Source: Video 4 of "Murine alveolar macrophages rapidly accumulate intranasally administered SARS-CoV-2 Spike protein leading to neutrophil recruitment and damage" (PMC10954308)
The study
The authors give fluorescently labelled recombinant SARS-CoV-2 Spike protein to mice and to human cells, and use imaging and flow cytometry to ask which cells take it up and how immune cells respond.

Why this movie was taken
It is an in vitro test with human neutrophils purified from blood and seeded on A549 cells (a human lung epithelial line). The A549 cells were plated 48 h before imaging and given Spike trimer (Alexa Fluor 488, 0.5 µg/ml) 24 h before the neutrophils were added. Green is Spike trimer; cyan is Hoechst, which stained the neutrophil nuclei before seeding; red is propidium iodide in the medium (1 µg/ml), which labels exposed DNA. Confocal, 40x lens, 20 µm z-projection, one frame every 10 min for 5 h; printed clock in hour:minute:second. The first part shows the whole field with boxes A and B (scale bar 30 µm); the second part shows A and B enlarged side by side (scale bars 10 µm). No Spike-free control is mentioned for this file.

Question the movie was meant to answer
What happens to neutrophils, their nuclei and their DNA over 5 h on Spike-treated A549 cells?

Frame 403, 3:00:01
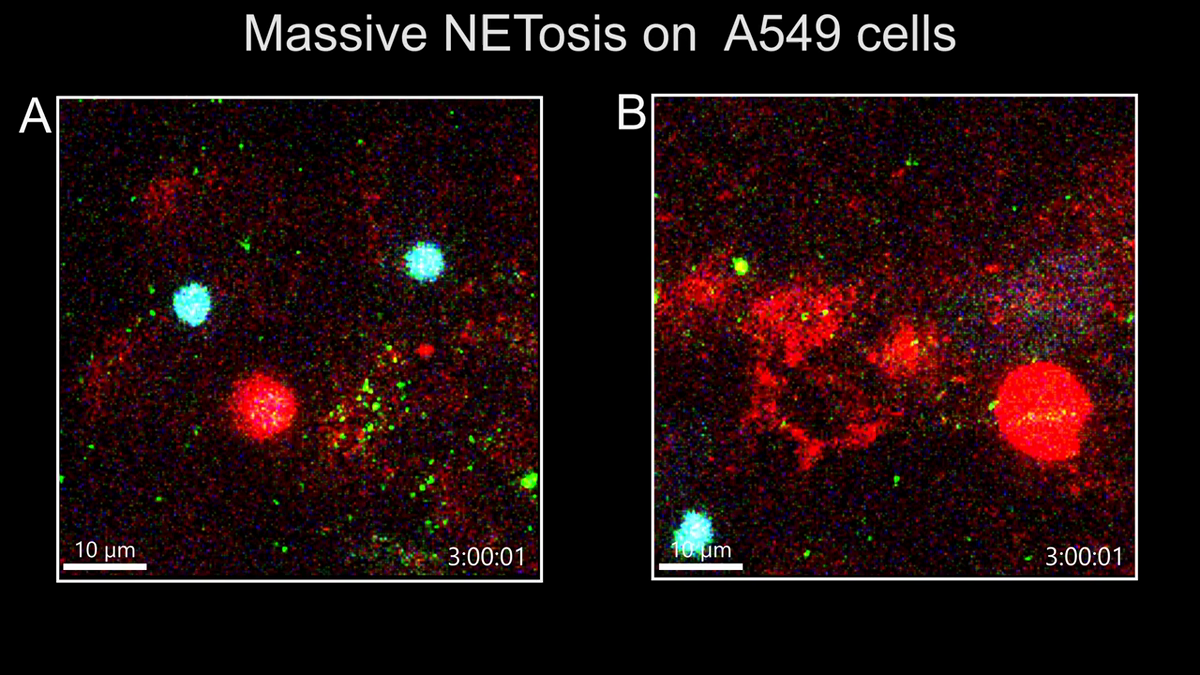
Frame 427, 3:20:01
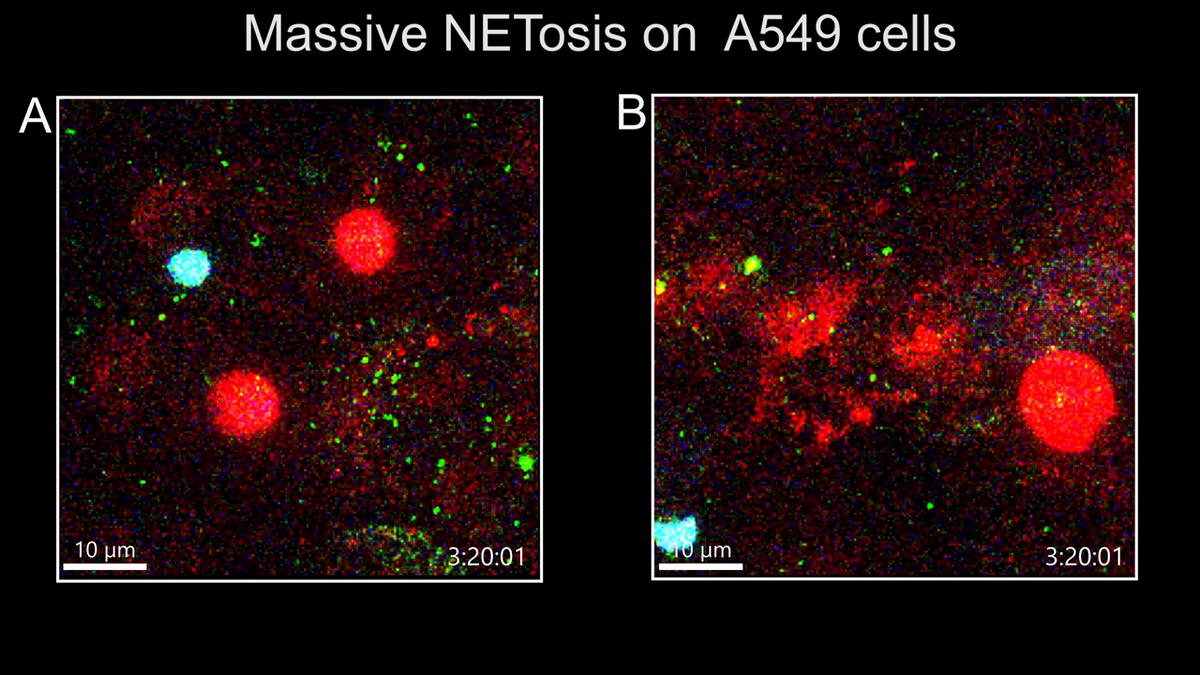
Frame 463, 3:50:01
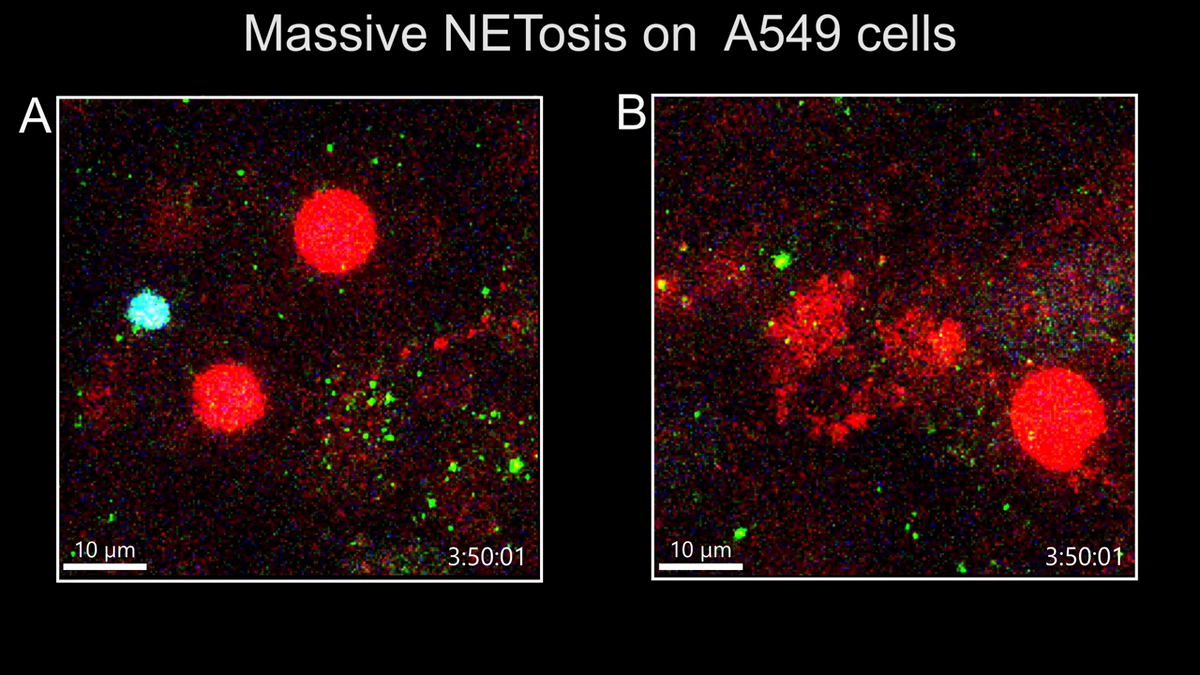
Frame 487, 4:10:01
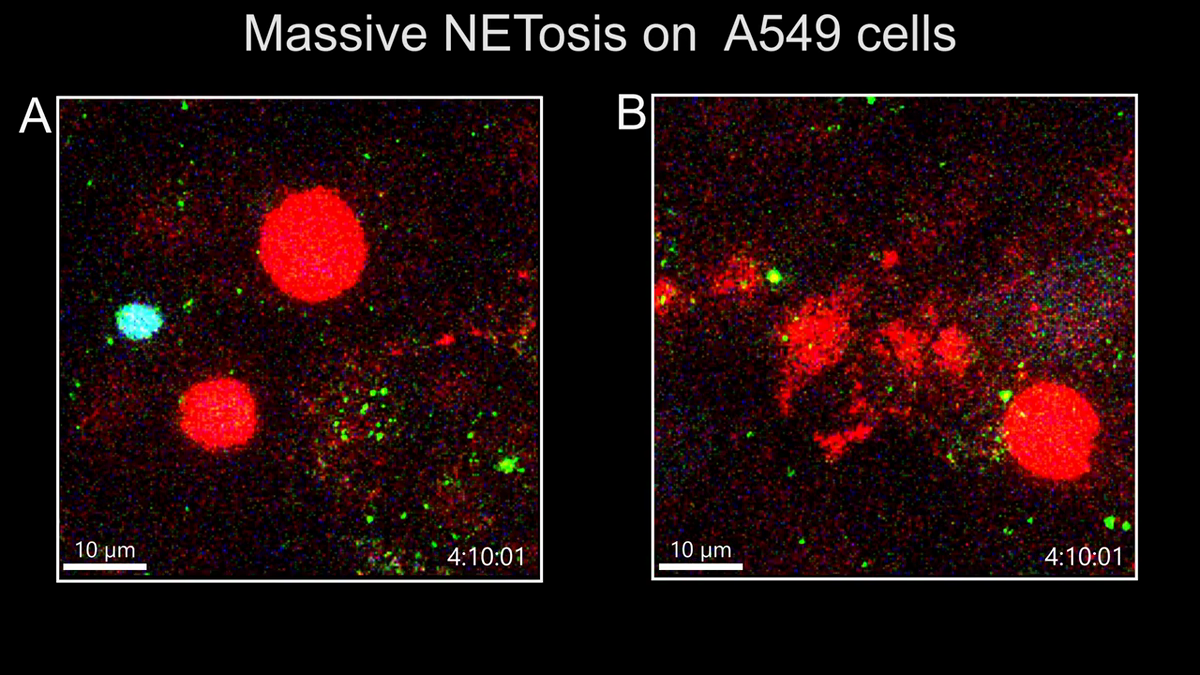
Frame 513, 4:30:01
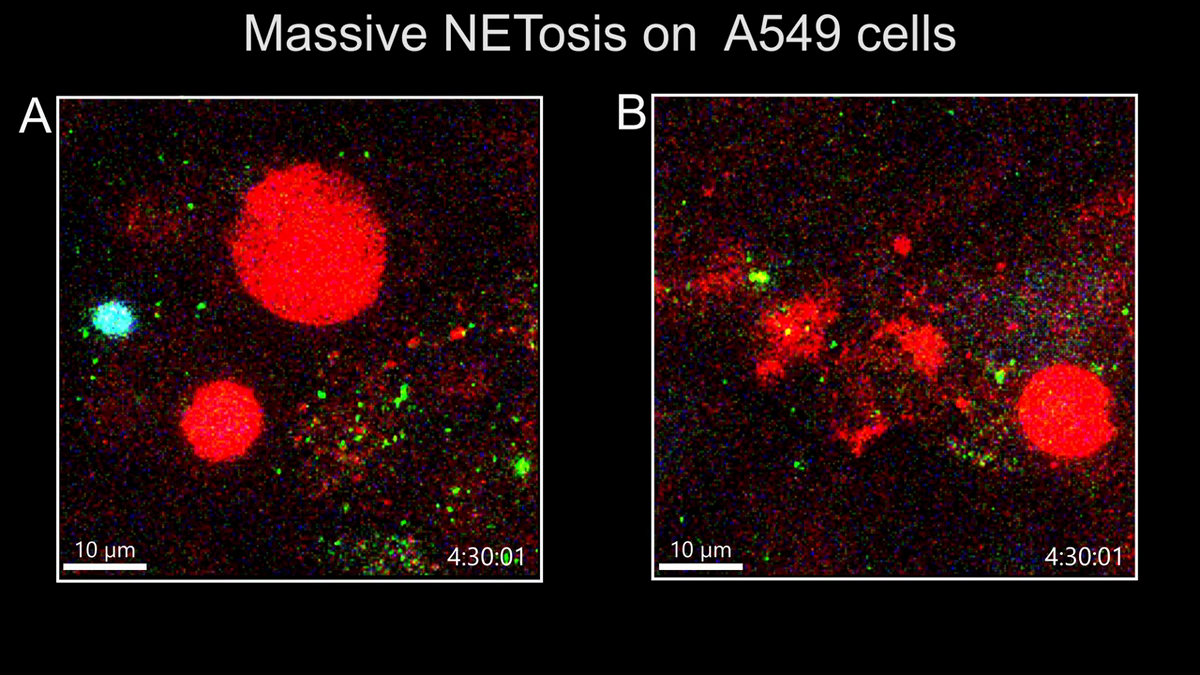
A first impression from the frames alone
A neutrophil that is already PI-permeable keeps swelling as a smooth sphere, speeding up over about 80 min before its DNA escapes. Seen: the PI-positive body is about 7-8 µm wide at 3:10-3:20, 10.4 at 3:50, 13.5 at 4:10, 16 at 4:20, 19 at 4:30 and 23 at 4:40, and then breaks into a cloud. Width grows roughly 8-11% per 10 min at first and roughly 17-21% per 10 min after 4:00. The body is round and evenly PI-bright until about 4:20, although it becomes larger than a resting neutrophil. Known: in PMA-driven NETosis the chromatin swells first and the plasma membrane ruptures later (PMC6138659). Here a small dye enters long before release. Inference: swelling of a dead, leaky cell that accelerates rather than plateaus suggests ongoing chromatin processing, or a lamina or cortex that weakens progressively, like a gel freed from its shell. Simple osmotic swelling at lysis should be fast and then stop. PI display saturation hides whether the DNA is diluted.

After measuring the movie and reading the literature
One leaky neutrophil's DNA ball swells ever faster
In one of six neutrophils that let a DNA dye in during this movie, the dye-filled ball grew faster and faster for about 80 to 90 minutes before losing its round shape; four others swelled slowly or levelled off and stayed whole, and one spread quickly and then slowed.

What is not settled comes first. The cause of the acceleration cannot be tested here: the movie is a saturated projection with no membrane marker, inhibitor or Spike-free control. My own preferred mechanism, a sudden escape from the cell boundary, was tested and failed.

The observation is real in one cell. The upper neutrophil in box A has a Hoechst-stained nucleus about 5 µm wide until 3:00. At 3:10 it is PI-positive and about 8 µm wide. It then grows to 22 µm by 4:40 and breaks into an irregular cloud. Growth rises from about 8% to 17-19% per 10 min and eases only in the last step. Several thresholds give the same curve, the edge does not broaden, and older PI-positive bodies in the same frames hold steady or shrink. Red is saturated until 4:20, so the even brightness noted by the first reader is uninformative.

It is 1 of 6. Six neutrophils turned from cyan to red, all before any cloud. Four stayed whole: one crept from 8.4 to 10.5 µm, two grew fast and levelled near 14 µm, one grew slowly. The box-B cell grew fastest at first, slowed and spread. Two of the four were watched for only 60-90 min after dye entry and might have followed later.

The interpretation is partly supported. Dye does enter long before the cloud, and swelling does speed up rather than plateau. Continued chromatin processing or a weakening shell would fit, but neither was seen. Growth is smooth, with no break, and upper A shows no fixed cell-sized halo for the DNA to fill, although two neighbours do show a nucleus growing inside a wider red body. The paper's DIC series shows one-sided release beside a remnant for box B; whether upper A had already left its cell before 4:40 is unknown. Ballooning and flattening remain possible.

The authors show box A as typical NETosis and plot no sizes, rates or outcomes. Dye entry followed by slow DNA release is known from ionomycin-treated neutrophils imaged with the same dyes; PMA-treated chromatin instead grows linearly in area until it meets the membrane. Thiam 2020, the most relevant ordering study, could not be opened.

Verdict: a real single-cell curve, a new case of a known kind. What is left is the accelerating shape in one cell, the mixed outcomes of six, and the caution that PI signal is not the same as extracellular DNA.

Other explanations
1. Discrete escape from the cell boundary near 3:50-4:00, then free swelling (about 12%). For: box B DIC; body exceeds a resting neutrophil's diameter (8.84 µm in PMC10418979) from about 3:30. Against: no growth break and no fixed halo.
2. A sealed or partly sealed cell ballooning, with PI-stained material filling it (about 12%). For: roundness; C and D look like ghosts of about 14 µm. Against: PI entry from the start, final 22 µm, no sudden collapse. No membrane marker, so not excluded.
3. Flattening rather than volume growth (about 8%). A z-projection cannot exclude it and saturation hides column density until 4:20. Weakly against: outline round to 4:20-4:30.
4. Display artefact: saturation, brightness or continued PI loading (about 3%). Against: same curve across thresholds, no edge broadening, old PI-positive bodies in the same frames steady or shrinking (12.8 to about 10.3 µm).
The first reader's two causes (ongoing chromatin processing; weakening lamina or cortex) are special cases of the best explanation. PAD4 plus calpain expands isolated nuclei (PMC6817590), so loosening after lysis is possible, but 5 of 6 neutrophils in the same medium do not accelerate and neither cause was tested.

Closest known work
Nearest, opened: PMC5423591, live imaging with Hoechst and PI. With ionomycin, neutrophil nuclei become PI-positive within 15 min and DNA then slowly leaks out over 3 h; with PMA nuclear swelling comes first; necrotic or apoptotic cells keep DNA inside. Same: dye entry well before release, and leaky cells that keep their DNA. Left as new: one accelerating single-cell size curve after dye entry, and mixed outcomes in one field.
PMC6138659 (opened): in PMA, chromatin area first grows linearly with time, meets the membrane, pauses, then ruptures. Differs: upper A's area grows faster than linearly and shows no pause; LPS and ionophore curves are plotted there but I did not view them.
PMC6817590 (opened): PAD4 plus calpain expand isolated nuclei.
PMC10418979 (opened): fixed-time sizes, control 8.84 µm, 12-13 µm at 120 min; no single-cell tracking.
PMC10626426 (opened): compact NET-like structures with candidalysin.
PMC7502743 (opened): ordered events in NETosis.
Could not be opened: Thiam 2020, PMC7132277, and review PMC8499668. Thiam 2020 may report graded membrane permeabilisation before release (recalled, untested), which would reduce the novelty further.

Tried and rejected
Own first reading (DNA fills a fixed cell-edge halo, then breaks free at 3:50-4:00): not supported for upper A.
Threshold or edge artefact: rejected. Repeated or spliced frames: none; the dim 1:00 frame is outside the window.
General behaviour of dying neutrophils: rejected, 5 of 6 do not accelerate. Lower A creeps about 2% per 10 min; C and D decelerate; E is slow and unsteady; box B grows fastest at first and then slows.
Fixed burst size: rejected, C sits near 14 µm while upper A passes 14 µm without slowing.
Caveat on the comparison: D and E were followed only about 90 and 60 min after PI entry, so they might still have burst or accelerated; C was followed 3.5 h and lower A 2.5 h. C's and D's bright cores keep growing inside the levelled outer edge. Lower A's outer edge rises at 4:40-5:00, but the upper cloud touches it then.
Not testable: DNA conservation (saturation), volume (projection), Spike dependence (no Spike-free control).

